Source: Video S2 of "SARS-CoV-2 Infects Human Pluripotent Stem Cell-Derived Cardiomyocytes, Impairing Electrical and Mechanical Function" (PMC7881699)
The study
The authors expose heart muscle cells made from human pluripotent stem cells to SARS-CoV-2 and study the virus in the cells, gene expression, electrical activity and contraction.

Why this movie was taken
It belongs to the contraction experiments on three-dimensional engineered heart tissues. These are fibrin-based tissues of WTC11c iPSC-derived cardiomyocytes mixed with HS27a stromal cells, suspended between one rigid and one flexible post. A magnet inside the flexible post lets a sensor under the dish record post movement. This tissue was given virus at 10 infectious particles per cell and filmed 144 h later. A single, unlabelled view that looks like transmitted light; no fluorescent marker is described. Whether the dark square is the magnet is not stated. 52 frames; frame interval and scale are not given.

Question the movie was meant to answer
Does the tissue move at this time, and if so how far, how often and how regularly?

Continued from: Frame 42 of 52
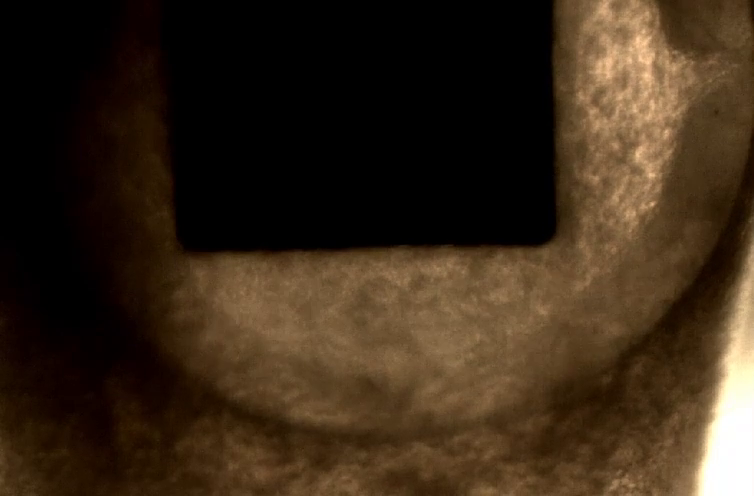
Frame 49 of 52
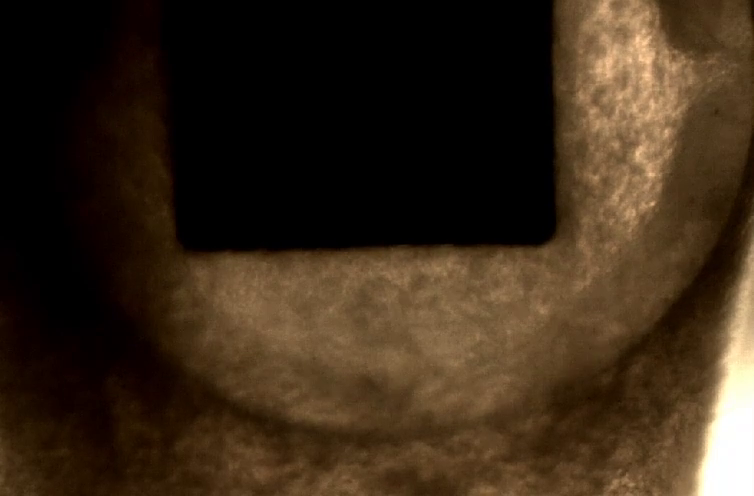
The muscle is quiet again, which completes the second cycle. From frame 42 to frame 49 the block, the mottled texture, the rim and the tissue along the free edge drift back together by about a tenth of a percent of the block's width, without any shortening between the block and the tissue beyond the rim. Both twitches are now followed by a still stretch, as expected when weak contractions alternate with a diastole-like rest. Calcium is probably low, few cross-bridges are cycling, and passive tension in cells and matrix balances the post.

The furthest pulls came at frames 16 and 36 and the releases at frames 18 and 38, so one cycle takes about 20 frames. A regular trigger would bring the next first small step near frames 51 to 52 and the main pull near frames 54 to 55. Rest at frame 49 is therefore just what a steady rhythm would show, and does not argue for or against one.

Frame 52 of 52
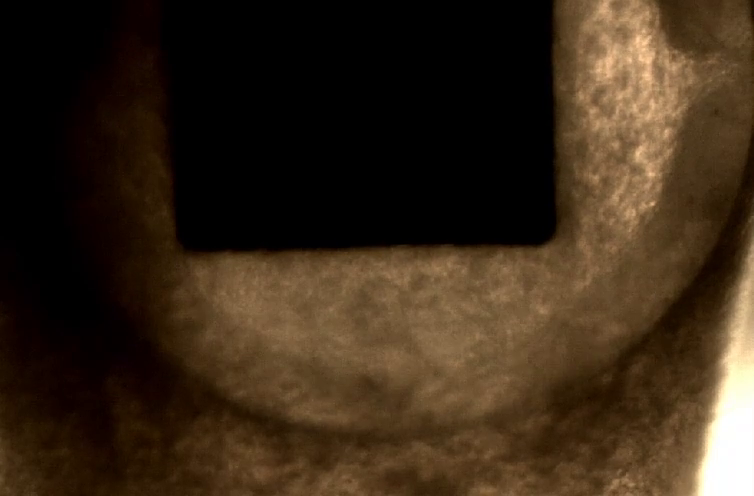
The muscle stays at rest to the end of the recording. From frame 49 to frame 52 the block holds its place, and the other regions shift only slightly, within the resting wander.

No third pull follows, but none was clearly due. With about 20 frames between the two twitches, the main pull would come two or three frames after the recording stops, and only its first small step might fall inside. The film therefore gives one interval and no test of regularity.

Overall, the movie shows two small twitches of nearly equal size, each bending the post by about one percent of the block's width. Tissue beyond the rim is carried less than the post both times, which fits shortening muscle and argues against a moving dish. Some myocytes are therefore probably still excitable and coupled 144 h after virus was added. Without a frame interval, scale or matched uninfected tissue in this film, neither rate nor force can be given, and the small reach cannot be assigned to the virus.

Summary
Each action potential should raise calcium in coupled cardiomyocytes, whose cross-bridges shorten the strip and bend the flexible post. As calcium falls, post recoil restretches the muscle. Virus could weaken any step.

The recording shows two weak cycles that are best read as twitches. From frame 1 to 11 nothing shortens; the whole view only wanders slightly. The block, probably the magnet, and the material around it take a first small step toward the tissue outside the rim at frame 12, make the main pull at frame 14, reach furthest at frames 16 to 17, return from frame 18 and are settled by frame 22. After a quiet stretch they step the same way at frame 31, make the main pull at frame 35, reach furthest at frames 36 to 37, return from frame 38 and settle by frame 42. The tissue then rests to frame 52. In both cycles the tissue beyond the middle of the rim moves only about seven-tenths to three-quarters as far as the block, so the material between them shortens and is restretched. The strip stays whole, with no obvious tear. Calcium, voltage and cross-bridges were not seen, so the mechanism comes from other work.

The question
Yes, the tissue moves, but little. The block travels about 0.9 percent of its width in the first cycle and about 1.0 percent in the second, several times the resting wander (compare frames 16 and 36 with frames 26 and 52). A moving dish would carry all regions equally, and it did not. Layers at different depths following a bending post could add to the unequal motion.

It happens twice in 52 frames. The furthest pulls and the releases are each 20 frames apart, give or take a frame or two because most images are shown twice. A third main pull would be due about frames 54 to 55, after the film ends, so regularity is untested; nothing here suggests irregular beating. Without scale or frame interval, distance and rate cannot be given.

In the paper's companion recording, by file order a tissue before virus, a similar block swings about 12 percent of its width, roughly twelve times further, at a spacing of about 19 frames. The two need not be the same tissue or a matched control, so the difference cannot be assigned to virus.

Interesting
1. The tissue keeps its gross shape and its beat but barely moves its post. Stromal cells and fibrin may preserve the strip while myocytes die, lose sarcomeres or uncouple; in iPSC-derived heart cells, SARS-CoV-2 exposure fragmented myofibrils in up to a fifth of cells (PMC8128284). Confidence is low to moderate, since this tissue's earlier force is unknown. Staining for troponin, alpha-actinin, connexin 43 and viral protein, beside time-matched mock-treated tissue, would test this.

2. The post, the texture near it and the tissue along the free edge move almost together, while tissue beyond the middle of the rim lags. Displacement should fall toward the rigid post if muscle in between shortens, so some active muscle may lie close to the post. Confidence is low to moderate, because depth differences could contribute. Whole-strip strain mapping with calcium or voltage imaging, before and during pacing, would locate active muscle.

3. The two twitches match in size and release timing, and the spacing of about 20 frames resembles that of the companion recording. If playback speeds are the same, pacemaking may be preserved while force is lost. Confidence is low, because neither frame rate is stated and each film holds at most two beats. Longer recordings with the magnetic sensor and voltage imaging, with and without pacing, would test it.

